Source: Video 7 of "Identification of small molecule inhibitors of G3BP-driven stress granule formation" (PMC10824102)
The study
The authors designed small molecules, G3Ia and G3Ib, to bind a pocket in the NTF2L domain of G3BP1/2, RNA-binding proteins of stress granules (cytoplasmic RNA-protein condensates). They test what these compounds do to stress granules in vitro and in living cells.

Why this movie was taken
It belongs to the experiments in which compound is added after the stress has begun, rather than before it. Live human U2OS cells stably expressing G3BP1-GFP (green, reports where G3BP1 is) were exposed to 250 µM sodium arsenite, an oxidative stress; 30 min later, compound was added at 50 µM with arsenite kept at 250 µM. Four panels, left to right: G3Ia, G3Ia′, G3Ib, G3Ib′. The primed compounds are the enantiomers, made as negative controls. Spinning disk confocal, 60× oil objective, 37°C. The printed clock runs from 4 to 46 min and appears to count from arsenite addition (imaging began 4 min after it), so compound goes in at about 30 min. Frames seem about 2 min apart (inferred). No scale bar seen in the frames supplied.

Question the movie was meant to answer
How is G3BP1-GFP distributed in the cells over time under arsenite, before and after compound is added, and does this differ between the four compounds?

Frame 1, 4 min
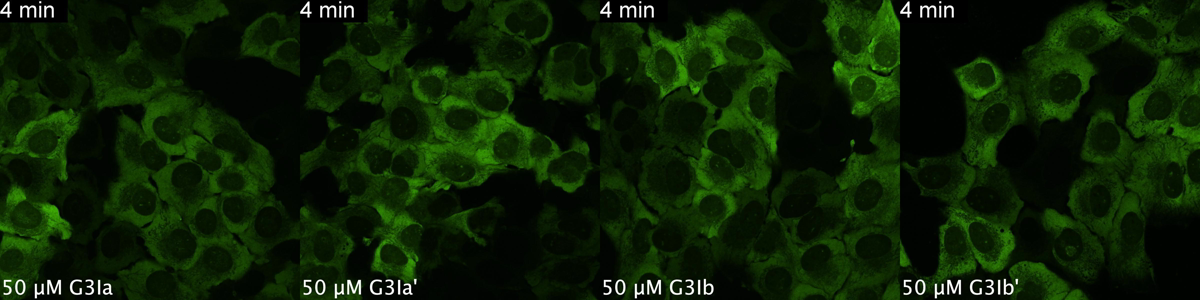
These U2OS cells are four minutes into arsenite and have not yet built stress granules: G3BP1-GFP is still spread through the cytoplasm in all four panels, and the close-up shows no cytoplasmic condensates. The protein is largely kept out of the nuclei, apart from a few faint specks of unknown nature, and the fine dark mottling in the cytoplasm is probably organelles that exclude it. Expression varies from cell to cell, which matters because condensation depends on concentration.

From other work, arsenite activates the kinase HRI, which phosphorylates eIF2α and blocks translation initiation. Ribosomes then run off their mRNAs, and the exposed RNA binds G3BP1/2. G3BP dimerises through its NTF2L domain, which lets it crosslink RNA into a network that condenses. The same domain binds either Caprin-1, which promotes stress granules, or USP10, which inhibits them [PMC10170197]. The diffuse state here fits a delay while polysomes empty.

The experiment will let granules form, then at about 30 min add compounds that occupy the NTF2L pocket, with arsenite still present. It asks whether granules already built still depend on that pocket. No cell has met a compound yet, so the four panels are equivalent replicates, and the enantiomers will later test whether any effect requires specific binding.

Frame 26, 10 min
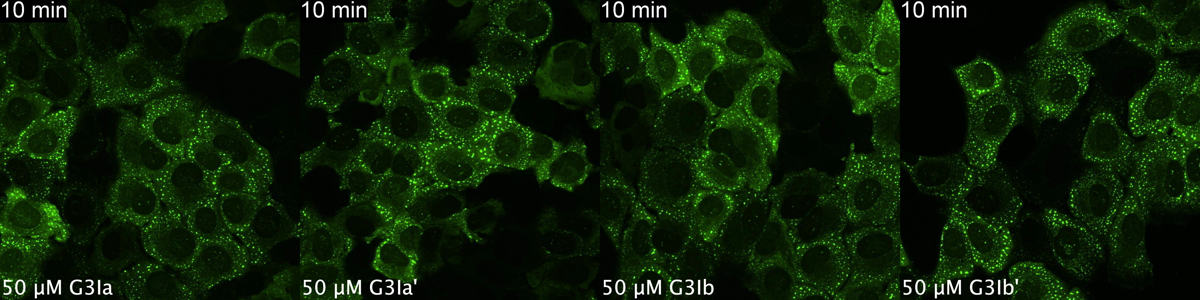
Stress granules have now assembled in most cells of all four panels. Within single cells the switch is abrupt: at 6 min only a few show fine cytoplasmic grain, chiefly in the G3Ib′ and G3Ia′ panels; by 8 min many hold distinct puncta, and by 10 min nearly all do. As puncta brighten, the cytoplasm between them dims, so existing G3BP1-GFP is being redistributed. This fits cells crossing a condensation threshold as translation stops and ribosome-free mRNA accumulates, though the movie shows neither step. In the close-up, fine grains give way to larger, rounder granules, probably through recruitment and fusion.

Onset varies by minutes between neighbours, and one cell at the edge of the G3Ia′ cluster is still diffuse. Expression alone does not set the order: some dim cells condense before brighter ones, so the speed of translational shutdown probably differs too. The panels' different timing precedes compound and cannot be a drug effect. The nuclear specks predate the granules, so they are probably separate structures.

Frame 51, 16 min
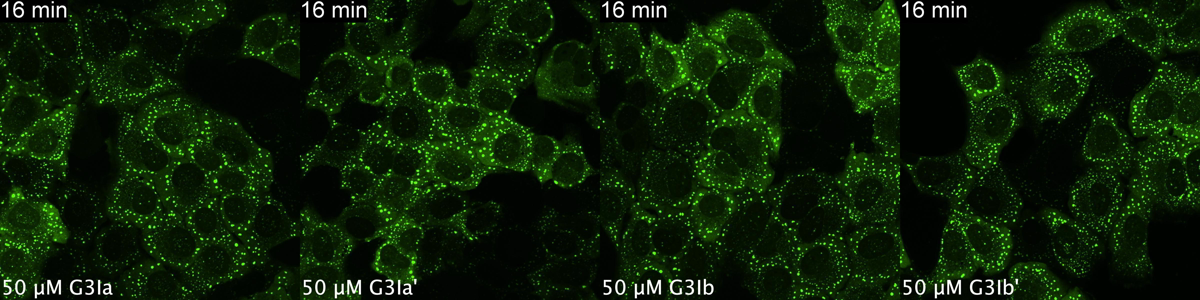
The stress granules are still filling: between 10 and 16 min the cells move more G3BP1-GFP out of the cytoplasm into granules that grow larger, rounder and brighter. The share of signal held in granules rises about 1.5- to 2-fold in every panel while the cytoplasm between them keeps thinning. The number of distinct granules does not fall. It climbs to about 12 to 14 min and then levels off, so recruitment from the diffuse pool probably drives most of this growth.

Some merging may be hidden within that total. In the bright close-up cells, crowded grain resolves into well-separated droplets, many close around nuclei, with nearly the same count at 16 as at 10 min, so losses by fusion or by exchange through the cytoplasm could be offset by new granules. The round shapes are liquid-like, but frames this far apart cannot tell these routes apart. The rise slows after 14 min.

Very dim cells beside the bright G3Ib cluster now show faint granules too, so little tagged protein is needed, probably because endogenous G3BP1/2 builds most of the network there. The late cell in the G3Ia′ panel shows its first few faint granules by 16 min but stays mostly diffuse, perhaps because its translation shuts down slowly. Nuclear specks show no comparable growth, supporting a separate identity.

All four panels are converging on a similar granule-rich state before compound.

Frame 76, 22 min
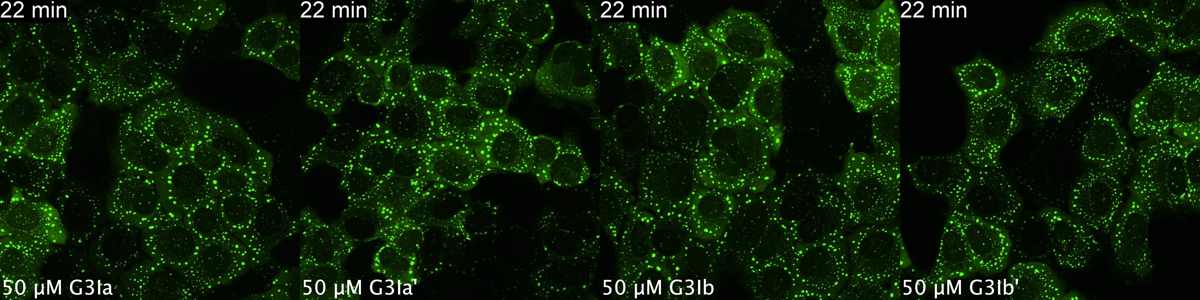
The stress granules are settling into a slowly coarsening, near-steady state. Between 16 and 22 min the cells keep roughly the same granule pattern in all four panels. The share of G3BP1-GFP held in granules rises only about 10%, and granule number slips by up to about 8%, so granules become modestly larger and sparser. In the close-up, granules shift, and some sit touching or as elongated pairs beside nuclei, consistent with occasional fusion, though the frames do not follow a merger through. The fast supply of newly released mRNA is probably nearly spent, leaving granules to grow increasingly from each other.

The lagging cell in the G3Ia′ panel now holds more of its small cytoplasmic granules in a still-bright diffuse pool: it is delayed, not unresponsive.

The strongly expressing cell beside it also keeps much G3BP1-GFP outside its large granules. RNA or partner proteins may limit condensation there, although cell thickness could contribute. This is the pre-compound baseline.

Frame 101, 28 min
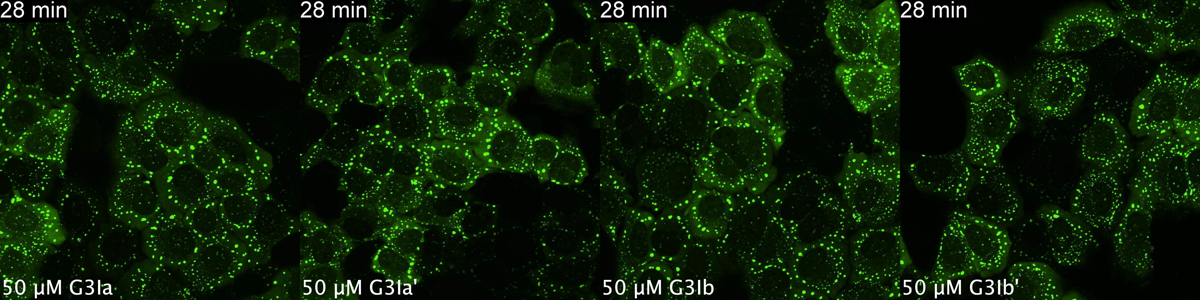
The stress granules are holding steady just before compound is due. From 22 to 28 min, cells in all four panels keep nearly the same granule pattern, with only small shifts and at most slight further coarsening. G3BP1-GFP between the granules shows no clear further loss, so condensed and diffuse pools appear close to balance while arsenite probably keeps translation off.

In the close-up, a few large granules crowded into the tip of a bright cell stay next to each other throughout without visibly rounding into one. Contact therefore need not bring quick fusion, although they could lie at different depths. The delayed cell in the G3Ia′ panel still combines small granules with a bright diffuse pool.

A stable pattern does not mean static molecules: in other work, G3BP1 exchanges with the cytoplasm within seconds to tens of seconds. If that holds here, the network must keep remaking its NTF2L contacts, giving a pocket-binding compound a chance to intervene. With this steady baseline, a prompt change confined to the active compounds would be hard to attribute to ongoing drift.

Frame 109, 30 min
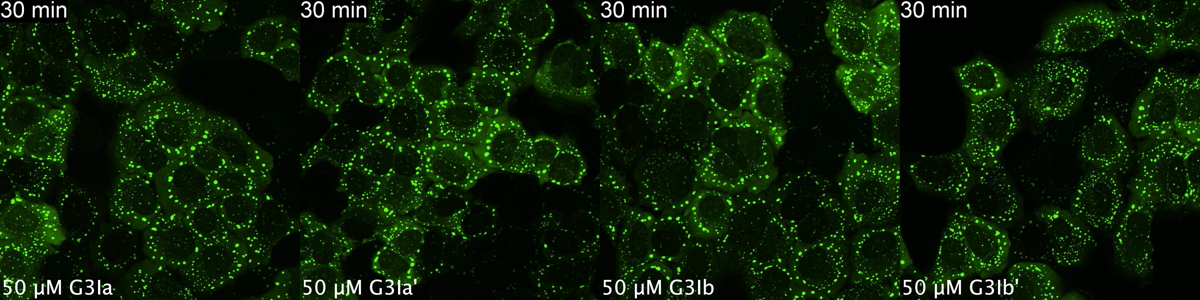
The stress granules remain intact as the clock reaches the expected time of compound addition. Cells in all four panels keep essentially the same number and brightness of G3BP1-GFP granules as at 28 min, and no panel shows G3BP1-GFP returning to the diffuse cytoplasmic pool. In the close-up of G3Ib′ cells, individual granules can be matched between frames. They shift slightly, and a few at the top of one cell bunch more tightly, which fits ordinary drift within the cytoplasm.

This does not yet test the compounds. The frame may precede addition, or compound may have had too little time to enter cells and occupy NTF2L pockets. It serves best as the last reference state: G3BP1 is mostly condensed, arsenite is present, and all four groups still behave alike.

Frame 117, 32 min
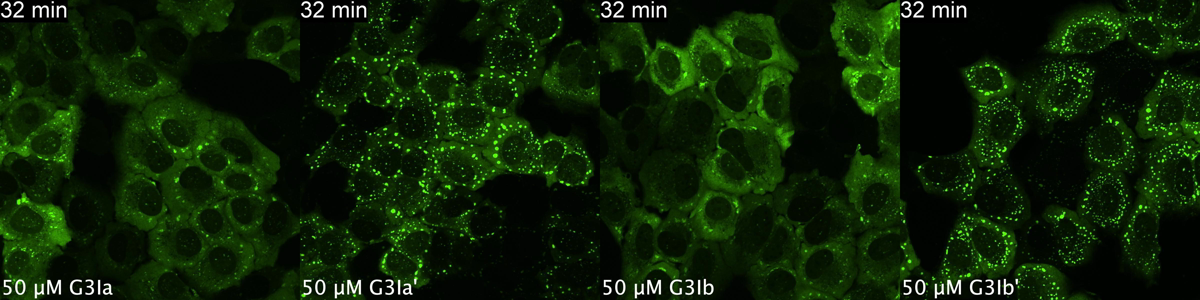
Stress granules are rapidly coming apart in cells given G3Ia or G3Ib, although the protocol keeps arsenite present. Within one two-minute interval these cells lose roughly five-sixths of the G3BP1-GFP signal they held in granules, and the cytoplasm brightens. The total signal does not drop, so the protein is returning to the diffuse pool rather than being lost. The two compounds clear a similar share, with slightly more distinct puncta left under G3Ia. In the G3Ib close-up, weak, sometimes irregular remnants persist near some former granule sites. Nuclei stay dark and keep their faint specks, further evidence that these are not stress granules.

All four fields jump sideways together between 30 and 32 min, as expected if the dish was disturbed by pipetting, so compound probably went in within this interval and dissolution took two minutes or less. Enantiomer-treated cells had the same disturbance yet keep bright granules, with only a 15 to 20% dip in granule signal. Addition, solvent or a focus shift can explain a dip of that size, not the near-complete loss.

Most likely, active compounds enter quickly and occupy NTF2L pockets as contacts turn over. In other work they disrupt the RNA–G3BP1–Caprin-1 network [PMC13036192], which would drop it below its condensation threshold. Renewed translation seems too slow to explain this, but was not measured. G3BP1-GFP alone cannot show whether RNA and other granule proteins disperse too.

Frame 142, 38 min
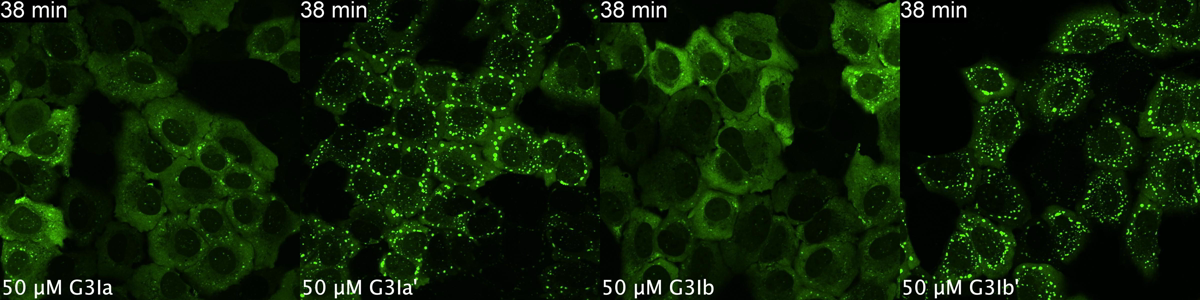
The cells have settled into two lasting states: G3BP1 stays largely dispersed with G3Ia or G3Ib, and condensed with the enantiomers. Most of the dissolution was over by 32 min, but the remaining puncta thin further in both active panels and reach their low point at about 34 to 36 min. No broad return of granules appears by 38 min, although arsenite is still present, which suggests continued occupancy of the NTF2L pocket.

G3Ib cells keep a mostly smooth cytoplasm with sparse weak puncta that barely change after 34 min. G3Ia cells still hold many small puncta, especially near nuclei in the central cluster, and these strengthen slightly between 36 and 38 min. That argues against G3Ia merely clearing granules more slowly. Weaker binding is an unlikely reason, since in other work G3Ia binds G3BP somewhat more tightly than G3Ib [PMC13036192]; lower intracellular levels could leave some network intact. The puncta's composition is unknown.

One G3Ia cell beside a bright neighbour rounds up, loses its granules and shows a fading dark nucleus by 38 min. It may be lifting out of the optical section or losing nuclear exclusion of G3BP1, and one cell cannot show a toxic effect.

In the G3Ib′ close-up, many granules can be matched throughout, drifting and at most coarsening slightly; even very dim cells keep theirs. Both enantiomer groups also regain most of their small dip at addition. This stability strengthens the case for stereospecific binding, rather than spontaneous recovery.

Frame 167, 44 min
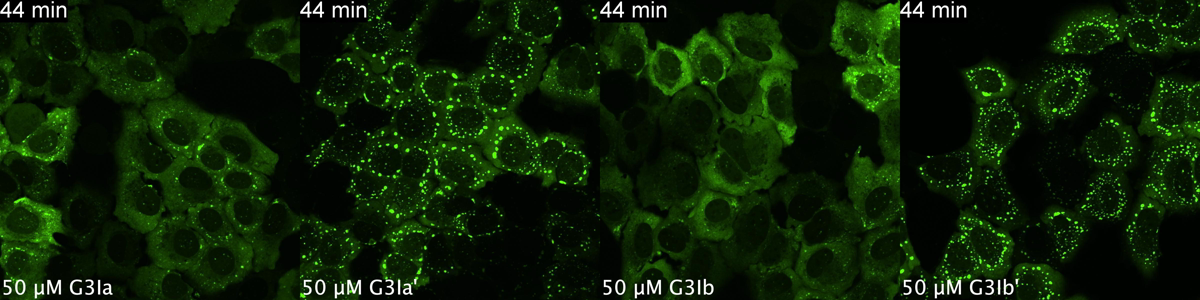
Cells given G3Ia or G3Ib still keep most G3BP1 dispersed about 14 minutes after the expected addition, but G3Ia cells are slowly recondensing a small part of it. The signal in their cytoplasmic puncta rises by about a fifth from 38 to 44 min, continuing a climb that began after 34 to 36 min, while G3Ib cells stay flat. In the G3Ia close-up, the fine grain at the wide end of one bright cell gives way by 42 to 44 min to fewer, larger spots, and the dim cell beneath it shows clearer small puncta.

The surrounding cytoplasm stays bright, and granule signal remains near a fifth of its level at 30 min, so the granule population is not rebuilt. A changing focus is an unlikely main cause, because the number of specks inside nuclei of the same field does not rise. The residual condensates probably recruit, fuse or exchange material while arsenite sustains the RNA supply, perhaps as the NTF2L pocket becomes slightly less occupied; the movie cannot separate these.

The same G3Ia cells reshape their borders, and one draws in a thin protrusion, so they remain mechanically active. Enantiomer-treated cells keep their bright granules with only small shifts, so the stereospecific difference persists.

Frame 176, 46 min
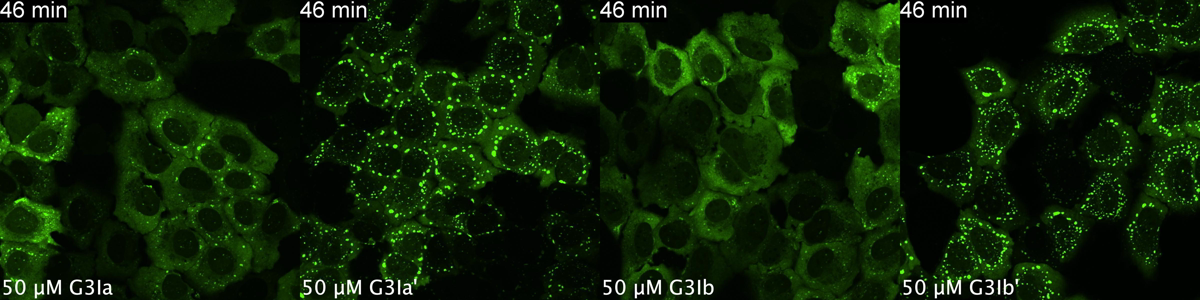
G3Ib cells still keep most G3BP1 dispersed about 16 minutes after the expected addition, with arsenite present, so the system ends the movie in the state it reached by 32 min. In the close-up, the bright cells keep a continuous cytoplasmic pool with scattered small puncta. Some puncta stand out slightly more, including an irregular cluster beside one round nucleus, but the change is too small to show regrowth and could reflect focus. Weak residual condensates probably persist in balance with dispersed G3BP1.

The clearest change is mechanical: a cell pulls its margin back, widening a gap with its neighbours. That could be ordinary motility or stress-related contraction.

G3Ia cells retain more puncta, while both enantiomers leave bright granules intact. Together, this suggests that mature granules still need a stereospecific NTF2L contact. The movie does not show binding directly, whether RNA and other granule proteins disperse, or whether washout would restore granules.

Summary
Arsenite is known to block translation initiation, freeing mRNA that G3BP1/2 can crosslink into stress granules through NTF2L-dependent contacts. At 4 min, G3BP1-GFP is diffuse in the cytoplasm. Cells begin condensing it at 6 to 8 min, and nearly all hold granules by 10 min while the cytoplasm between them dims. By 16 min the granules hold about 1.5 to 2 times as much G3BP1-GFP without becoming fewer, so they grow mainly by recruitment. They then coarsen slowly, with a small fall in number, and are near steady state from 22 to 30 min, alike in all four panels. By 32 min, after an addition that probably fell between 30 and 32 min, G3Ia and G3Ib cells have lost roughly five-sixths of their granule signal and their cytoplasm has brightened, so G3BP1-GFP has redistributed rather than disappeared. Clearance is deepest at 34 to 36 min. G3Ib cells then stay flat to 46 min, whereas G3Ia cells slowly regain some puncta. Enantiomer-treated cells dip slightly at addition but keep bright granules throughout. Mature granules therefore probably still depend on NTF2L contacts that turn over quickly enough for a pocket-binding compound to intervene.

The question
The movie answers it clearly for G3BP1-GFP distribution. Before compound, all four groups go from diffuse (4 min) to granular (16 min) and remain so at 30 min. Afterwards they split: at 32, 38 and 46 min, G3Ib cells are mostly diffuse with sparse weak puncta, G3Ia cells are largely diffuse but keep more puncta, and G3Ia′ and G3Ib′ cells retain bright granules. The 30 and 32 min frames are decisive, and 38 and 46 min show that the difference lasts. The movie does not show pocket binding, the fate of RNA or other granule proteins, or reversibility. It has one field per compound, so the G3Ia–G3Ib difference is less secure, although the paper's heat-stress movie also shows more granule signal left under G3Ia.

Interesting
1. G3Ia leaves small puncta, many near nuclei, whose signal rises by nearly half from 34 to 46 min while G3Ib puncta barely change. Specks inside the same nuclei do not brighten steadily, so focus is an unlikely cause. They could be a compound-resistant core, processing bodies that retain G3BP1, or a network regrowing as pocket occupancy falls. G3Ia is reported to bind somewhat more tightly than G3Ib [PMC13036192], so affinity alone does not explain it. I am fairly sure of the rise in this field, not of its cause. Test with dose series, a second dose at 40 min, intracellular compound levels, and co-labelling for poly(A) RNA, Caprin-1, UBAP2L and DCP1A.

2. One cell in the G3Ia′ panel condenses late, showing its first faint granules by 16 min and keeping small granules in a bright diffuse pool before compound, while some dimmer cells condense early. Translational shutdown may therefore set onset more than tagged G3BP1 level. The delay is clear, its cause a guess. Test with a single-cell translation reporter plus total G3BP1 measurement.

3. Most dissolution takes at most about two minutes, and about one minute in the heat-stress movie, whereas neighbouring granules can touch for minutes without visibly merging. Molecular exchange may be fast although whole-granule fusion is slow. I am moderately sure; contacts could lie at different depths. Test with second-scale 3D imaging and photobleaching.

